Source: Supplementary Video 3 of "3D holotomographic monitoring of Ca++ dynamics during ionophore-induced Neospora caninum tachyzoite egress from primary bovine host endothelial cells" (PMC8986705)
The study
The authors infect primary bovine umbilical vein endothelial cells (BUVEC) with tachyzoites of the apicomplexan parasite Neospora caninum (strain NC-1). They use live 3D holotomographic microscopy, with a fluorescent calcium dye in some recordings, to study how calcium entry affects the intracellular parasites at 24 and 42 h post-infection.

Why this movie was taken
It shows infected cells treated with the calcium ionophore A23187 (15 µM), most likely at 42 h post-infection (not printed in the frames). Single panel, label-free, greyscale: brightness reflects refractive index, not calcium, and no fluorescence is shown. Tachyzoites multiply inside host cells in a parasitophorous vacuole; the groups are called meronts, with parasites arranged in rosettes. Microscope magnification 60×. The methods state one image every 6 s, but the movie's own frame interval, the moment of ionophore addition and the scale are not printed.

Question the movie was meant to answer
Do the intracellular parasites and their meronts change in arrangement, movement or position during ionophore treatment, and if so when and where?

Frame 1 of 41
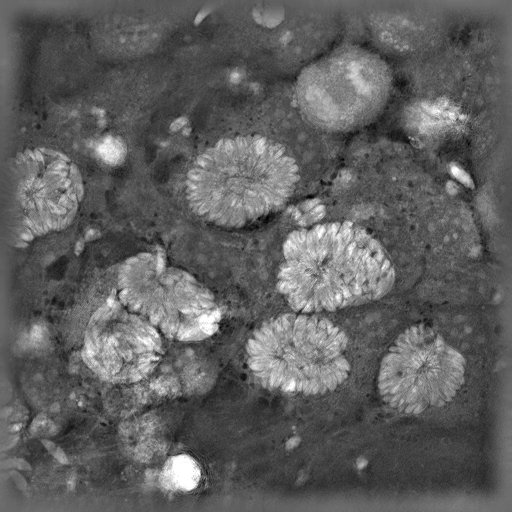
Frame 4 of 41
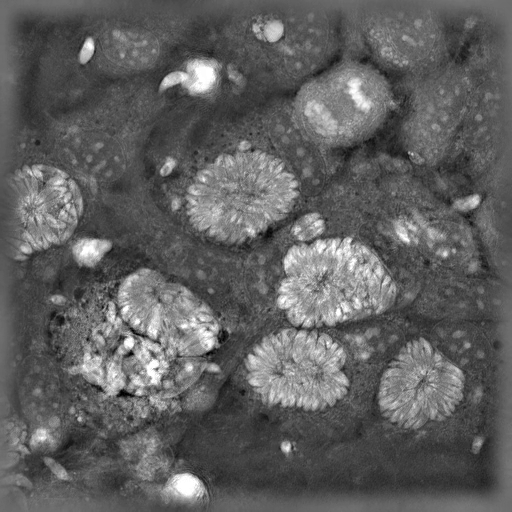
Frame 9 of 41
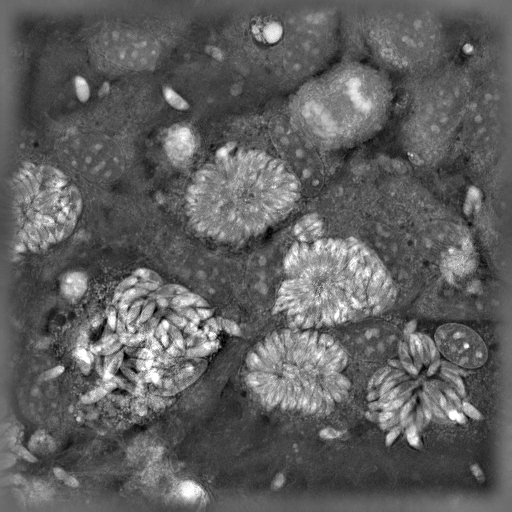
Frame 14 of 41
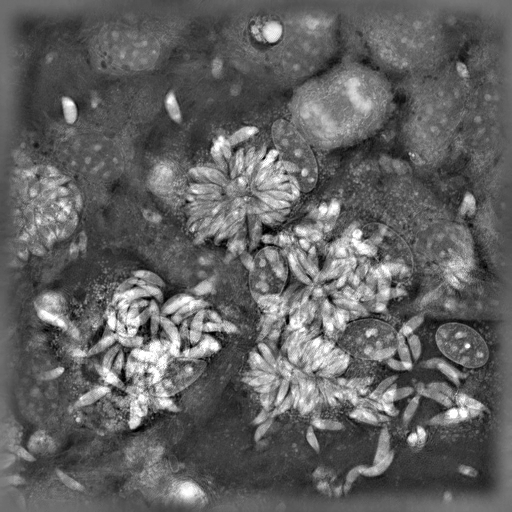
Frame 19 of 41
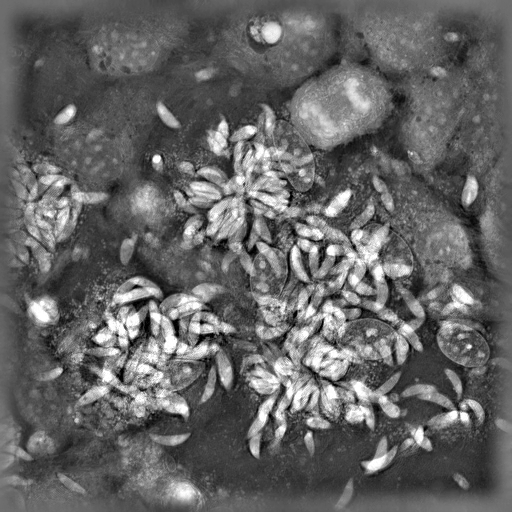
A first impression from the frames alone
Host nuclei become outlined before their rosettes fully open, repeatedly. Seen: the nucleus under the swirling meront gains an outline at frames 2-3, before breakup is clear at frame 4. The lower-right nucleus is faint at frame 7 and sharp at frame 9 as the rosette splays. A nucleus beside the middle rosette is faintly outlined at frames 10-11, before the burst at 12-14. One beside the upper rosette is outlined by frames 10-12, while that rosette stays mostly whole until about 17. The notes left the order open, but four neighbours share the same direction. Established: loss of cytosol lowers refractive index around a nucleus, and apicomplexans can secrete pore-forming proteins. Inference: the host plasma membrane may become permeable before parasite dispersal, either from ionophore injury or from early secretion inside a still-packed vacuole.

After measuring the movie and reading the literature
Host nuclei sharpen around parasite exit, not before
After a calcium-raising drug is added, some infected host cells' nuclei brighten and gain a crisp outline at about the time the parasite cluster beside them opens, but the same change happens in a companion movie where no parasites leave, so it cannot by itself be read as an early step of escape.

What is missing comes first: there is no permeability dye, no uninfected ionophore refractive-index movie and no pore-former mutant, so the cause of the nuclear change is untested. What can be checked is whether it exists and its order.

It exists. Of five nuclei near meronts, three are thinly outlined while their rosettes are packed. This is in cells that open at different times, is blurred by a 16-pixel field jump, and resembles nuclei at rest. Four of five then take a faster step: brighter and sharper. In none of the four does the step clearly precede all loosening of its rosette. The lower-right nucleus goes from 83 to 97 and shrinks about 20% between frames 7 and 8, the frame in which its rosette fans out. Frame 8 was missing from the reader's sheet. The middle pair coincides at frames 11-12. The upper nucleus steps at 10-12, before the bulk burst near 15 but after the first tachyzoite emerges at 7-8. The lower-middle nucleus leads slightly or coincides. The swirling meront is disordered at the start.

The decisive comparison is the 24-h movie, where parasites do not leave. Seven of seven measured nuclei brighten there within about six minutes, some abruptly, some gradually. At 42 h with dye, two of two change; in one cell a vacuole opens with the nuclear change while two others stay packed. So egress is not needed. Calcium-overload injury of infected cells is the simplest reading, inferred and not shown.

Some results cut the other way. Two nuclei without visible meronts do not brighten lastingly in the main movie, so the drug alone may not suffice over four minutes, and a parasite contribution stays possible. A nucleus near the left-edge meront stays flat though that meront opens, ownership uncertain. Fluo-4 shows no loss, giving leakage no support. My original control disc was misplaced and has been replaced.

The paper's text passages, three figures and supplementary figure do not discuss the nuclei; it states no evident cytotoxicity in the first five minutes, which these images qualify. In T. gondii, PLP1-dependent permeabilisation of host cells by ionophore with immobilised parasites is already published. What remains new is a label-free nuclear correlate in another species. An uninfected ionophore control with a permeability dye would settle it.

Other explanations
1. Parasite pore-former permeabilises the host shortly before dispersal (about 22%; may combine with the best explanation). For: known for T. gondii under A23187; nucleus leads the bulk burst in N4, perhaps N2b, and the later vacuoles of one ESM 3 cell; non-meront nuclei stay flat. Against: brightening without egress in 7 of 7 nuclei at 24 h (though 24-h parasites may secrete); first tachyzoite out before the N4 step; same-frame timing in N2 and N3. Not tested directly.
2. Mechanical: parasite movement deforms or uncovers the nucleus (about 8%). For: same-frame timing in N2, N3. Against: same change at 24 h without opening.
3. Focus, drift or display scaling (about 5% for the abrupt step). Average projection of stacks, flat background and flat repositioned control nuclei argue against. The field jump at frames 3-4 could contribute to the early faint outlines; the raw stacks needed to exclude cell-by-cell height change are unavailable.

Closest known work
Nearest: PMC4223073 (passages opened): T. gondii, A23187 with cytochalasin D-immobilised parasites makes host nuclei propidium-iodide positive within 3 min, requiring PLP1. Same: ionophore, host permeability separable from parasite movement. Differs: species, fixed end-point dye assay, 2 µM, no nuclear optical change. Left as new: only the label-free nuclear brightening and its timing in N. caninum-infected endothelium.
PMC3514314 (passages opened): vacuole-membrane permeabilisation about 1.5 min after A23187 with motility blocked; host nucleus not followed.
PMC10433743 (passages opened): holotomography of T. gondii egress and host lysis; no nuclear step in passages read.
PMC9624417, PMC6152992 (passages opened): induced egress, PLP-1; no nuclear timing in passages read.
PMC10329692 (title and abstract only): nuclear condensation and mitochondrial fragmentation in stressed cells.

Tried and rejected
Automatic ellipse fits locked on to bright parasite rims; dynamic-programming contours were off-centre for many nuclei; several hand ellipses in a check were misplaced. Areas from these were dropped; only N2 is used. A check's top-left control and a check's main-movie discs missed their nuclei; replaced by a check. The fixed-angle rim ridge failed to register the obvious N2 step, so N2 rests on interior brightness and images. Fluo-4 as a leak test: no drop, inconclusive. 24-h background also rises late (76 to 85-93), so late slow nuclear rises there are not counted as steps.

